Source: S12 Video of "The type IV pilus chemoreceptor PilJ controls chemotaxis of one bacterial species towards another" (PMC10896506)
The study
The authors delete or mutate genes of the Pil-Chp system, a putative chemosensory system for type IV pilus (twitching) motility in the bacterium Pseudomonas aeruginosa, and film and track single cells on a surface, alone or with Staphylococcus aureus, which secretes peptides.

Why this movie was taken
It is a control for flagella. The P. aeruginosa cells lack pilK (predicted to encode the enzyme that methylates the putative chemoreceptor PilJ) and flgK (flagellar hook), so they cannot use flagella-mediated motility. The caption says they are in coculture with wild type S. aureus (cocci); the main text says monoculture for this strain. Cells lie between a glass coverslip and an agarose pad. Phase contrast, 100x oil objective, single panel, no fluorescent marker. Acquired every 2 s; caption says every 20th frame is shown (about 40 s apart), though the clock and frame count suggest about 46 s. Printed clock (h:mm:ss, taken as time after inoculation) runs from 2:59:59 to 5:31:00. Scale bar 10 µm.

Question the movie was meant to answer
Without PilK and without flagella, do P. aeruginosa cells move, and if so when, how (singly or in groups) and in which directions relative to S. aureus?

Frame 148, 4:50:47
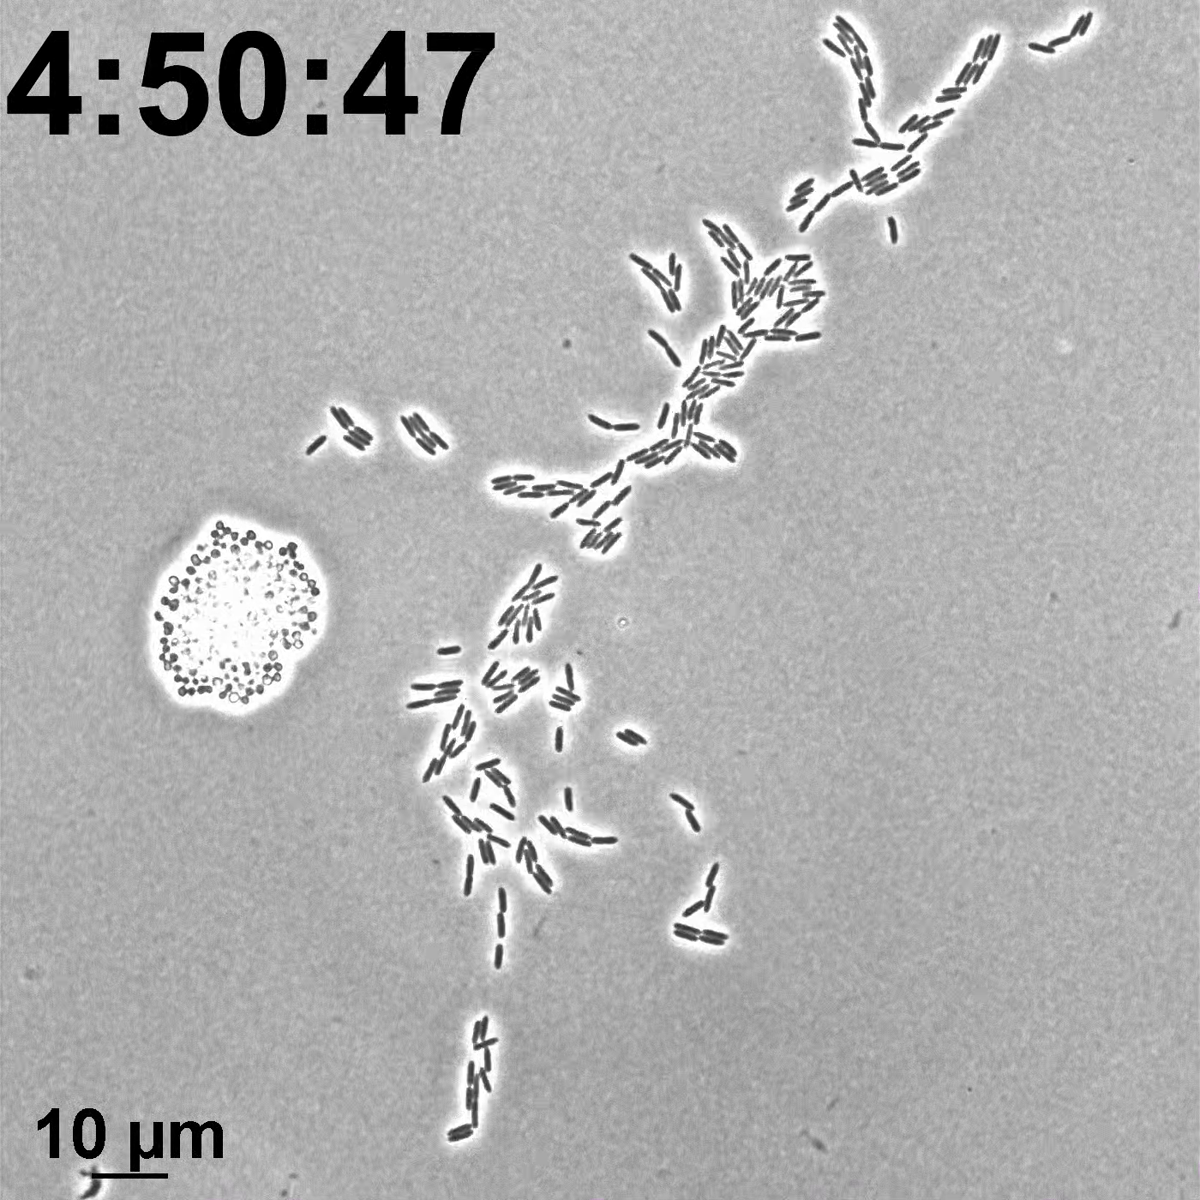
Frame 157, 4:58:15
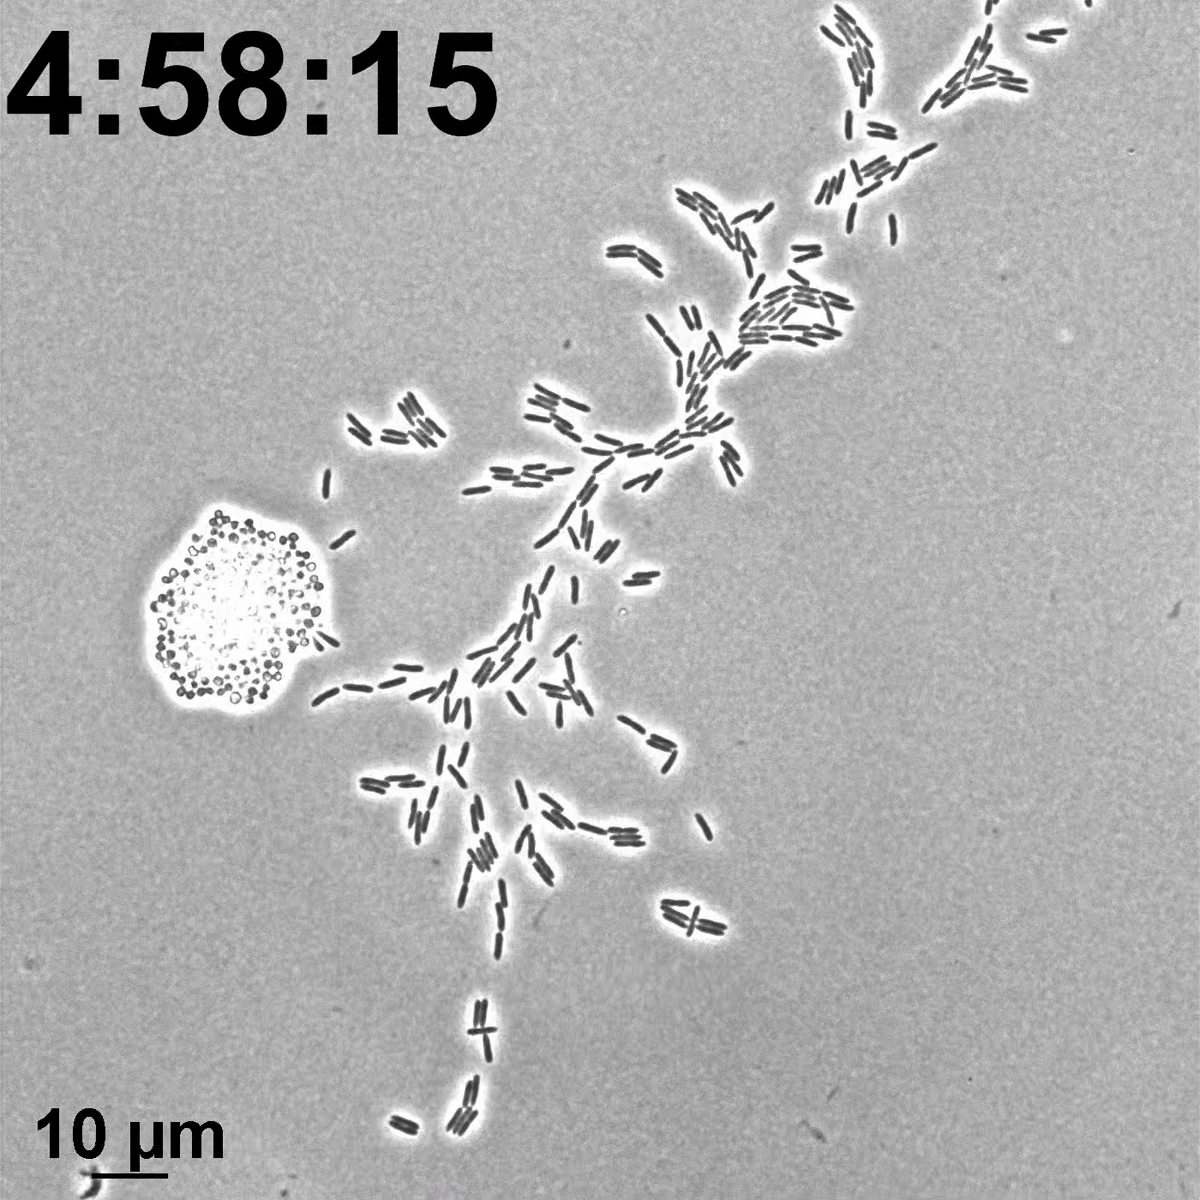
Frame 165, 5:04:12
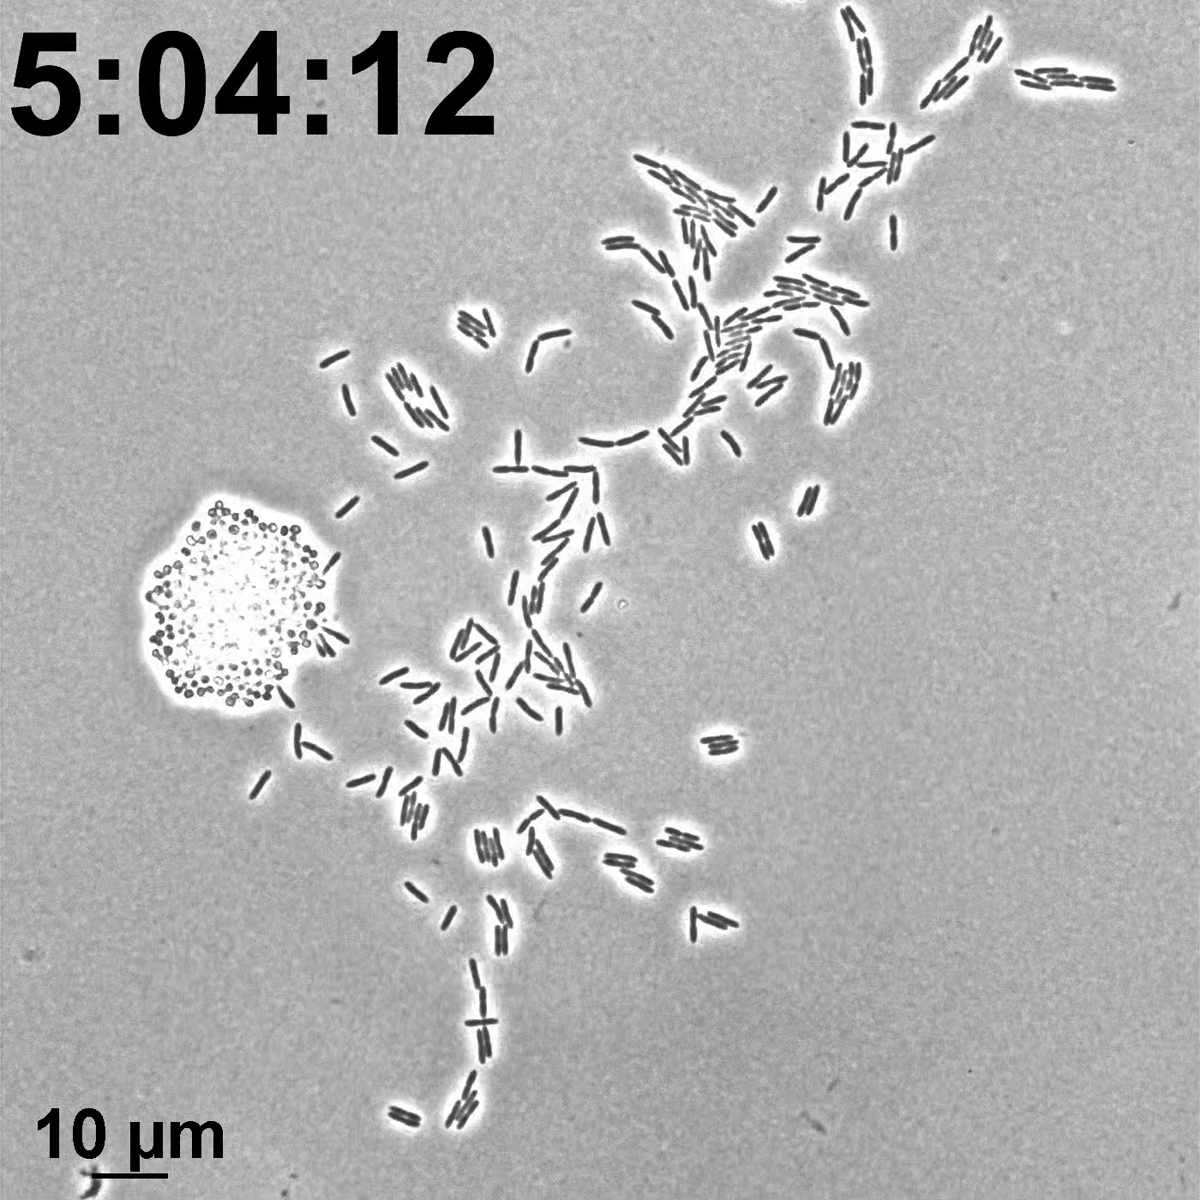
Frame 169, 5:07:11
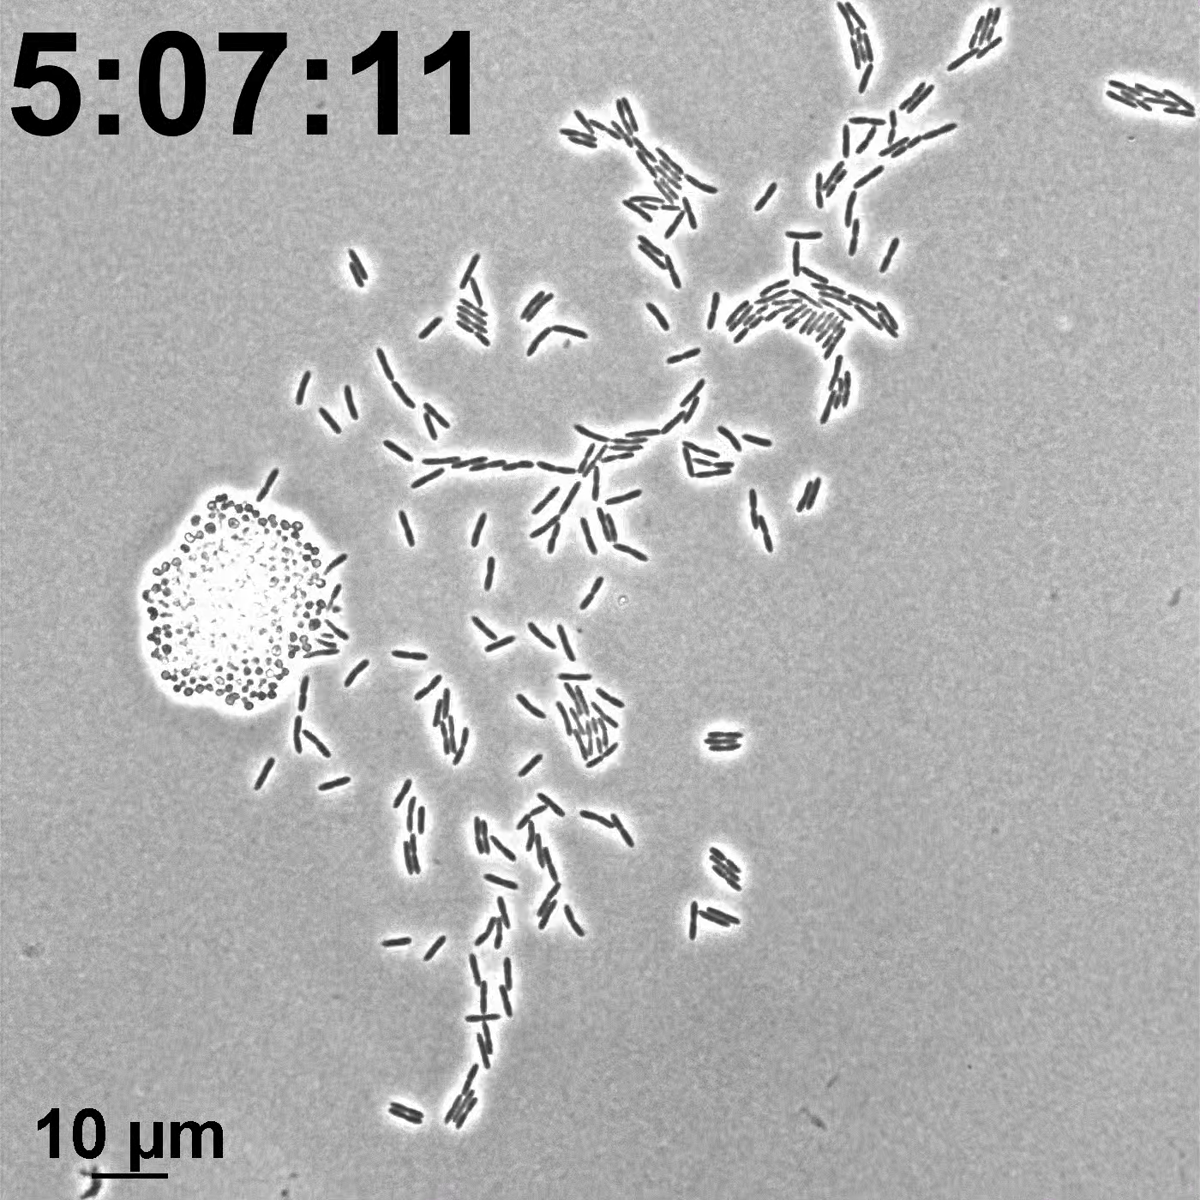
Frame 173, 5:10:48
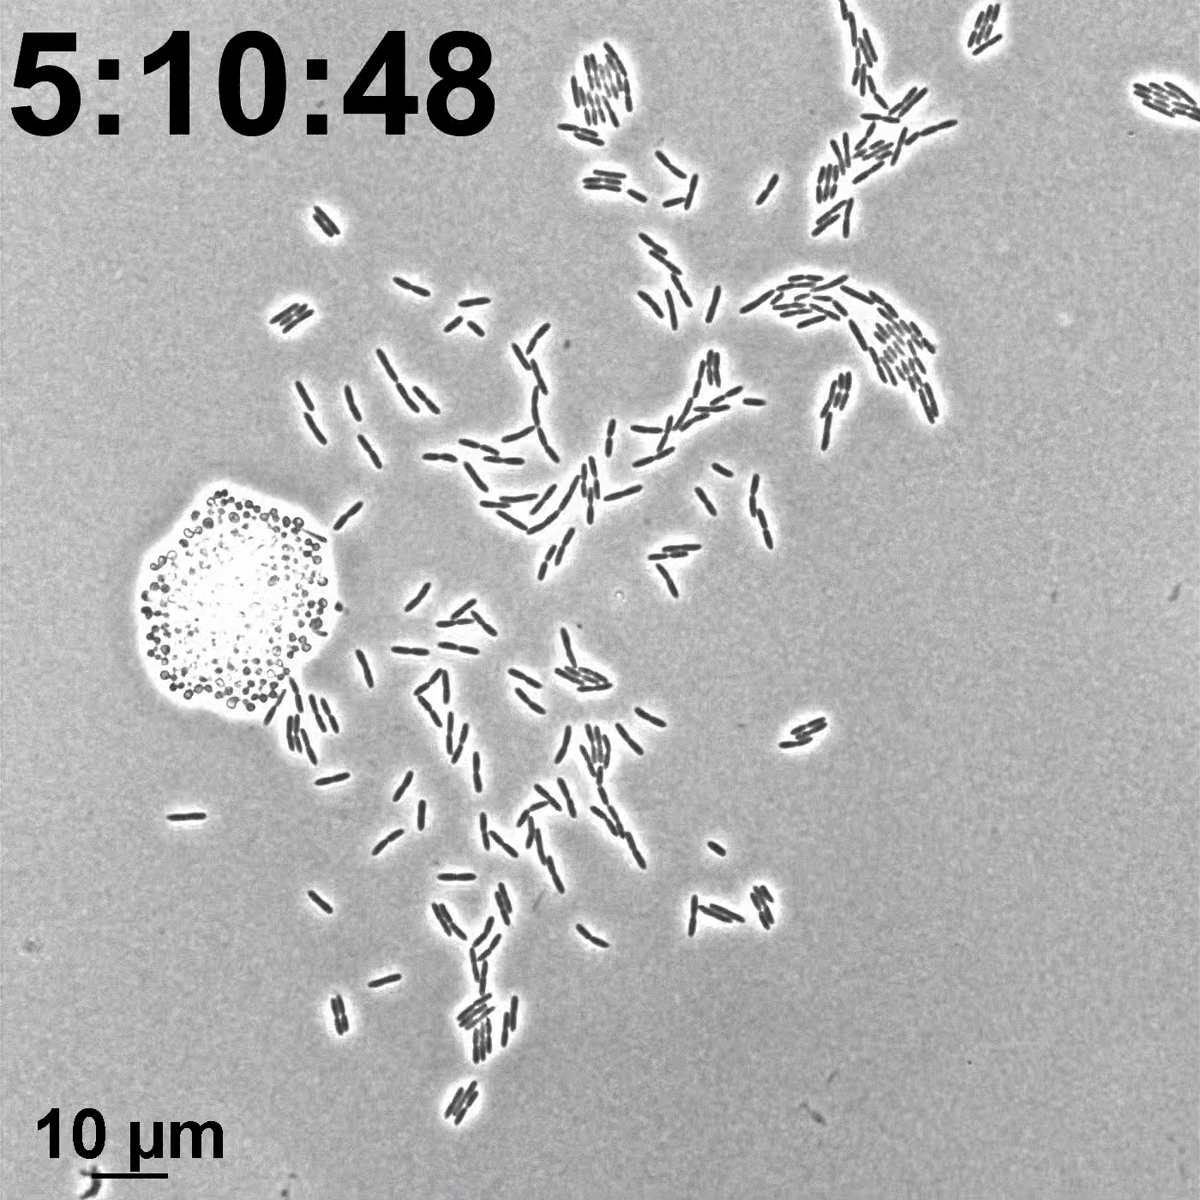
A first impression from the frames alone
Switch within about 20 minutes from raft-only escape to widespread single-cell movement. For about an hour after 3:45 almost all long-range travel is by packed rafts or clumps, and shed singles mostly sit still. From about 4:49 to 5:07 groups across much of the field fragment and lone rods cross open gaps. The change is fast compared with the roughly 35-40 min doubling time, so dilution by growth alone seems too slow. Possible causes are a rise in pilus activity per cell, weaker cell-cell contacts, accumulated S. aureus secretions, crowding or time on the surface. In this strain it happens without PilK or flagella, so neither is strictly required. One field cannot identify the trigger.

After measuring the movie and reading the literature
Early lone bacteria sit still; later ones move
In one filmed field, bacteria without PilK or flagella first travelled only in packs and left a few motionless single cells behind; from about 4 h 45 min single cells moved too and activity kept rising to the end, much as earlier work described for the normal strain beside Staphylococcus.

What cannot be tested comes first. There is no ΔpilK ΔflgK movie without S. aureus, the main movie is one field, and none of five other movies had enough early single cells to repeat the key contrast. The cause is therefore open.

The first reader saw Pseudomonas lacking PilK and flagella leave in packs for about an hour and then as single cells. I segmented the rods, removed stage drift, picked out isolated rods and linked them between frames. The core holds. Before 4:45, 3 of 123 single-cell steps exceeded 1 µm per 45 s; then 6 of 32, 16 of 52, 43 of 134, 52 of 164 and finally 185 of 366. By track, 0 of 10 early singles moved 2 µm net, against 10 of 20 at 4:57-5:07. Three definitions of 'isolated' agree. Singles did not increase while the population quadrupled, then outran growth, so dilution is excluded.

'Switch' is too strong. Only 9% of cells are isolated at 5:02 and 25% at 5:30; groups of four or fewer already held a third of cells an hour earlier. Turnover of cell-covered area climbs as a ramp from about 4:45, but it had been as high at 3:45 during the first raft burst. What is new near 4:45 is movement by lone cells, not movement as such.

On cause the evidence is split. Singles within 15 µm of S. aureus are more mobile than those beyond 50 µm (9 of 16 against 3 of 32), and a ranking by distance persists when all cells are counted after 4:55. Yet all zones start rising together, with no ranking at 4:45, and movers sort themselves towards S. aureus. In a ΔpilK monoculture, singles also appear near 4:40, though few move. I favour the known S. aureus-promoted response at about 50%, with time on the surface at about 30%. The paper's cAMP data show no ΔpilK rise.

Most of this is in print. Limoli 2019 describes rafts at 4 h 28 min giving way to single cells at 4 h 34 min beside S. aureus, without need of flagella. The source paper reports hypermotile singles or small packs in ΔpilK and the same in ΔpilK ΔflgK; its Fig 2, S2 and S3 pool time and omit this strain. What remains is a time course in this strain and motionless early singles, resting on ten tracks. Replicate dishes with and without S. aureus would settle it.

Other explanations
(a) Time on the surface or culture age, independent of S. aureus, about 30%. For: field-wide onset in all distance zones; first singles at about 4:40 in S6 monoculture. Against: in S6 mobility does not ramp, but this is one field and ΔpilK varies dish to dish.

(b) Weaker cell-cell contacts alone, about 7%. For: group size falls after 5:00 and large-raft turnover rises only after singles do. Against: already isolated singles did not move for an hour.

(c) Crowding, about 5%. For: onset at N of about 130-160. Against: S8 and S6 reach larger N with few mobile singles.

(d) Sorting: the early singles were a left-behind, inactive minority, about 7% as the whole explanation. For: only 10 tracks. Against: turnover of all cells also rises.

(e) Growth dilution, drift, frame interval or segmentation, about 1%. Against: N^-0.33 to N^3.5; drift subtracted; mean interval was longest (59 s) just before onset and 46 s at onset, which works against the effect; three join distances agree.

A cAMP rise is unsupported: Fig 5E-F shows ΔpilK not different from wild type, 0-5 h.

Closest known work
Nearest: PMC6910820 (Limoli 2019, opened). Wild type beside S. aureus is in rafts at 4 h 28 min, individual cells exit at 4 h 34 min and move faster, towards S. aureus; ΔflgK keeps the single-cell behaviours; ΔpilA does not leave as singles. Same: species, assay, order, near-identical clock time, no need for flagella. Left as new: that it is seen without PilK as a time course, and that isolated singles were immobile before it (10 tracks, one field).

PMC10896506 (source, opened): hypermotile singles and small packs in ΔpilK and ΔpilK ΔflgK; no time course.

PMC10802355 (passages opened): surfactant spreading driven by flagella; different mechanism.

PMC5385500 (search abstract only): pilus number and activity rise with time on a surface; a lead for rival (a).

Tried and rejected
Growth dilution. Drift: two estimates compared, colony track used. Definition of isolated. A completed switch by 5:07. A field-wide first appearance of activity: rejected, since turnover was already 0.24 at 3:45. A clean S. aureus distance effect at onset: not found before 4:55. First S6 run failed on a misread scale bar; rerun in a check. Turnover in other movies is not drift-corrected (for example 0.23 in one S11 bin, although S11 is non-motile), so it is compared only loosely. Cell numbers in dense colonies are underestimated.

